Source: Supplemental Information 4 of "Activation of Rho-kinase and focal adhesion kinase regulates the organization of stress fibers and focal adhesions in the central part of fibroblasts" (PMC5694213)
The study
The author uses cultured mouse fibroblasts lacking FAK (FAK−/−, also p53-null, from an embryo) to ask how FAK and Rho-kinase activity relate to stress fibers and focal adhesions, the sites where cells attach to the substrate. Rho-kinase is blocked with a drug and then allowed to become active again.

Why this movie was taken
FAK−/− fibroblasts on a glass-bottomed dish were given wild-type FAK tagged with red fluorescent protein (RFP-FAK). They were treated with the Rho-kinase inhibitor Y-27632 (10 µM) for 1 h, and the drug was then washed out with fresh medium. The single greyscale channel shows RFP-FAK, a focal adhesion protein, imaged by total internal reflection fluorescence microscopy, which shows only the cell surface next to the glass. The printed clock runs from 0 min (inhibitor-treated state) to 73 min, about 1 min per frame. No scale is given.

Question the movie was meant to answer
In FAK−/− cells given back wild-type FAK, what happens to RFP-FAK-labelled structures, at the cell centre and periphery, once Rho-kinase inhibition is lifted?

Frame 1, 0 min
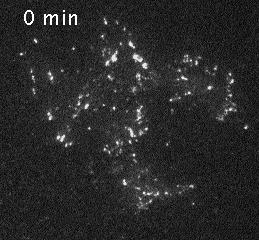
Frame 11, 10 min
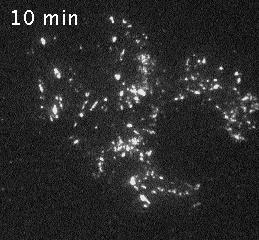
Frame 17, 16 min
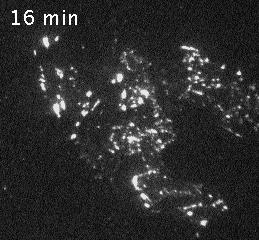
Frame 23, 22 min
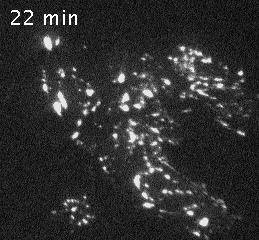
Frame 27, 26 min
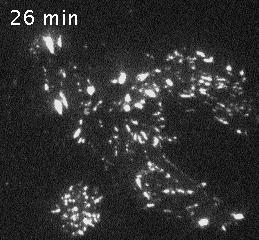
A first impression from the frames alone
RFP-FAK assembles in successive local clouds of dots that flare, dissolve and sometimes leave large adhesions. Seen: a dense hazy cluster flares in the upper centre (about 2-8 min), then in the lower centre (8-14 min). Clouds appear again in the lower centre and in the upper-right group near 22-23 min, and small dots crowd the oblong upper-central patch at 25-27 min. Each lasts minutes, and several are followed by fewer, stouter patches or streaks. Established: ventral actin and adhesion waves and podosome-like clusters occur in other cells. Inference: assembly after washout may come in local pulses that relocate through the cell, with FAK clouds as precursors of selected adhesions, rather than as uniform maturation. The sequence could also be unrelated events or local changes in membrane height.

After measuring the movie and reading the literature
FAK dots brighten in local bursts after washout
In one filmed cell, FAK-labelled adhesion dots brightened and faded in five local bursts during the first half hour after a Rho-kinase inhibitor was removed, and only 3 of 79 tracked dots born in four of the burst regions lasted 20 minutes.

The tests that would decide the cause are missing: no membrane marker, no actin or myosin channel, and one cell. What follows is description plus a graded guess.

After the Rho-kinase inhibitor is removed, the paper says that small central adhesions gradually enlarge. Frame by frame, the first half hour is burstier. Five local flares are seen in this one cell. The upper centre brightens twice (50 at 3 min, 56 at 8 min, with 32 between). The lower centre brightens twice (47 at 10-14 min, 43.5 at 23 min, with 19 between and 17.5 after). The upper right peaks at 22 min. The left flank stays nearly level. The reader's observation is confirmed.

Focus softened at 20-23 min, so some haze is blur, but simulated blur barely alters the regional mean. Height is harder to dismiss. Spot number in the lower centre hardly changed while brightness changed over twofold, and the signal between dots rose and fell too, as a membrane approaching the glass would give. Against height, dots in the second flare match the first at only 0.52, compared with 0.77-0.85 elsewhere, though ordinary turnover would also lower that.

The interpretation is partly supported. Local pulses are seen. Relocation of one activity is not: a gap separates upper and lower clouds, and most wave fits are poor; the one good fit is faster than the frame rate can resolve. Clouds as precursors get mixed results. Later adhesions overlap clouds more than chance in 5 of 7 comparisons, but many were already there. Only 3 of 79 dots born in four clouds lasted 20 min, against 20 of 178 elsewhere (p=0.06), and crowding shortens such tracks.

My preferred reading, about 40%, is ordinary turnover of small adhesions as the cell reshapes. Three of five flares sit where the outline changed. Against it, the first lower-centre flare began before the edge advanced, and the second peaked before most of the retraction; for the two upper-centre flares the edge could not be measured. Known parallels are focal complexes recovering first after blebbistatin washout and, nearest, adhesive ventral waves lasting about 7 min that never become stable adhesions.

No other movie repeats the experiment; FRNK cells show fewer pulses (6 in 90 tiles against 30 in 55) but differ in construct and brightness. Fig. 5 displays the flares without comment. What is left as new is small: local FAK flares after Y-27632 washout in one cell, cause untested.

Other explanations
1. Ventral adhesive actin/integrin waves, about 20%. FOR: minutes-long, interior, few survivors; first lower-centre spread has a gradient (3.5 um/min, R2 0.48) and one upper-centre flare fits a plane well (6.7 um/min, R2 0.78). AGAINST: these are faster than the reported 1.61+/-1.06 um/min; the upper-centre timing spread (SD 0.5 min) is below the 1-min frame interval, so its speed is not resolved; the other fits are poor (R2 0.02-0.47); no actin channel.
2. Local membrane height or evanescent-field change, about 20%. FOR: brightness and inter-dot signal pulse together while spot number hardly changes; no membrane marker. AGAINST: pattern correlation between lower-centre flares (13 vs 23 min) is 0.52, against 0.85 and 0.77 in left flank and foot, and upper centre 8 vs 13 min is 0.25. This is weak evidence: ordinary turnover over 10 min would also lower correlation, and it is higher over shorter gaps (20 vs 23 min 0.68; upper centre 3 vs 8 min 0.75).
3. Rho/myosin contraction pulses, about 10%. FOR: ROCK is being reactivated; second lower-centre flare comes near the turn to retraction. AGAINST: two cycles, no Rho or myosin marker.
4. Focus, exposure, bleaching, about 5%. FOR: background jumps (frames 14, 40, 44, 45), refocus at frame 25. AGAINST: regions do not pulse together; blur test.
5. Unrelated chance fluctuations of adhesion turnover, about 5%: not excluded with one cell.

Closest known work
Nearest: PMC3206032 (opened), adhesive F-actin/integrin waves: patches of 6.9+/-3.2 min, infrequent in mouse embryonic fibroblasts, not inhibited but enhanced by blebbistatin, never becoming stable adhesions. Same: short-lived interior adhesion-protein patches. Differs: propagating bands, no ROCK washout, no FAK imaging in the passages read.
PMC3396643 (opened), blebbistatin washout in REF52: protrusion and focal complexes recover within minutes, then mature. Same: small adhesions first after release of inhibition. Differs: different drug; no repeated local flares in the passages read.
PMC4167701 (opened): adhesions mature with protrusion-retraction cycles, but cycles last about 1 min at leading edges.
PMC10435235 (opened): Cas clusters precede focal adhesions; other protein and cells.
PMC7710677 (opened): Rho/myosin pulses; no FAK clouds in the passages read.
PMC3767655 (abstract only): Y-27632 addition removes FAK from adhesions.
Left as new: only that five local FAK flares appear in one cell after Y-27632 washout.

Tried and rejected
- Activity travelling from upper to lower centre: not supported; a dim gap separates them in the kymograph.
- Clouds as precursors of selected adhesions: mixed. Overlap of later adhesion area with clouds against the 95th centile of random shifts: clouds 2-9 min: 0.50 vs 0.39 at 16 min, 0.27 vs 0.32 at 30 min; clouds 7-15: 0.54 vs 0.41 at 22, 0.42 vs 0.38 at 30, 0.40 vs 0.42 at 40; clouds 20-24: 0.68 vs 0.36 at 32, 0.59 vs 0.37 at 40. So 5 of 7 exceed chance, but clouds were defined by brightness and include adhesions already present; in the last case only 8-9 adhesions were new and 22-25% of them lay in the cloud. Tracking gives 3/79 survivors. Neither settles it.
- Focus or whole-frame brightness as main cause: rejected.
- Edge motion as driver: timing does not fit cleanly.
- Podosomes: not resolvable at this pixel size.
- FRNK as a clean negative control: not valid.

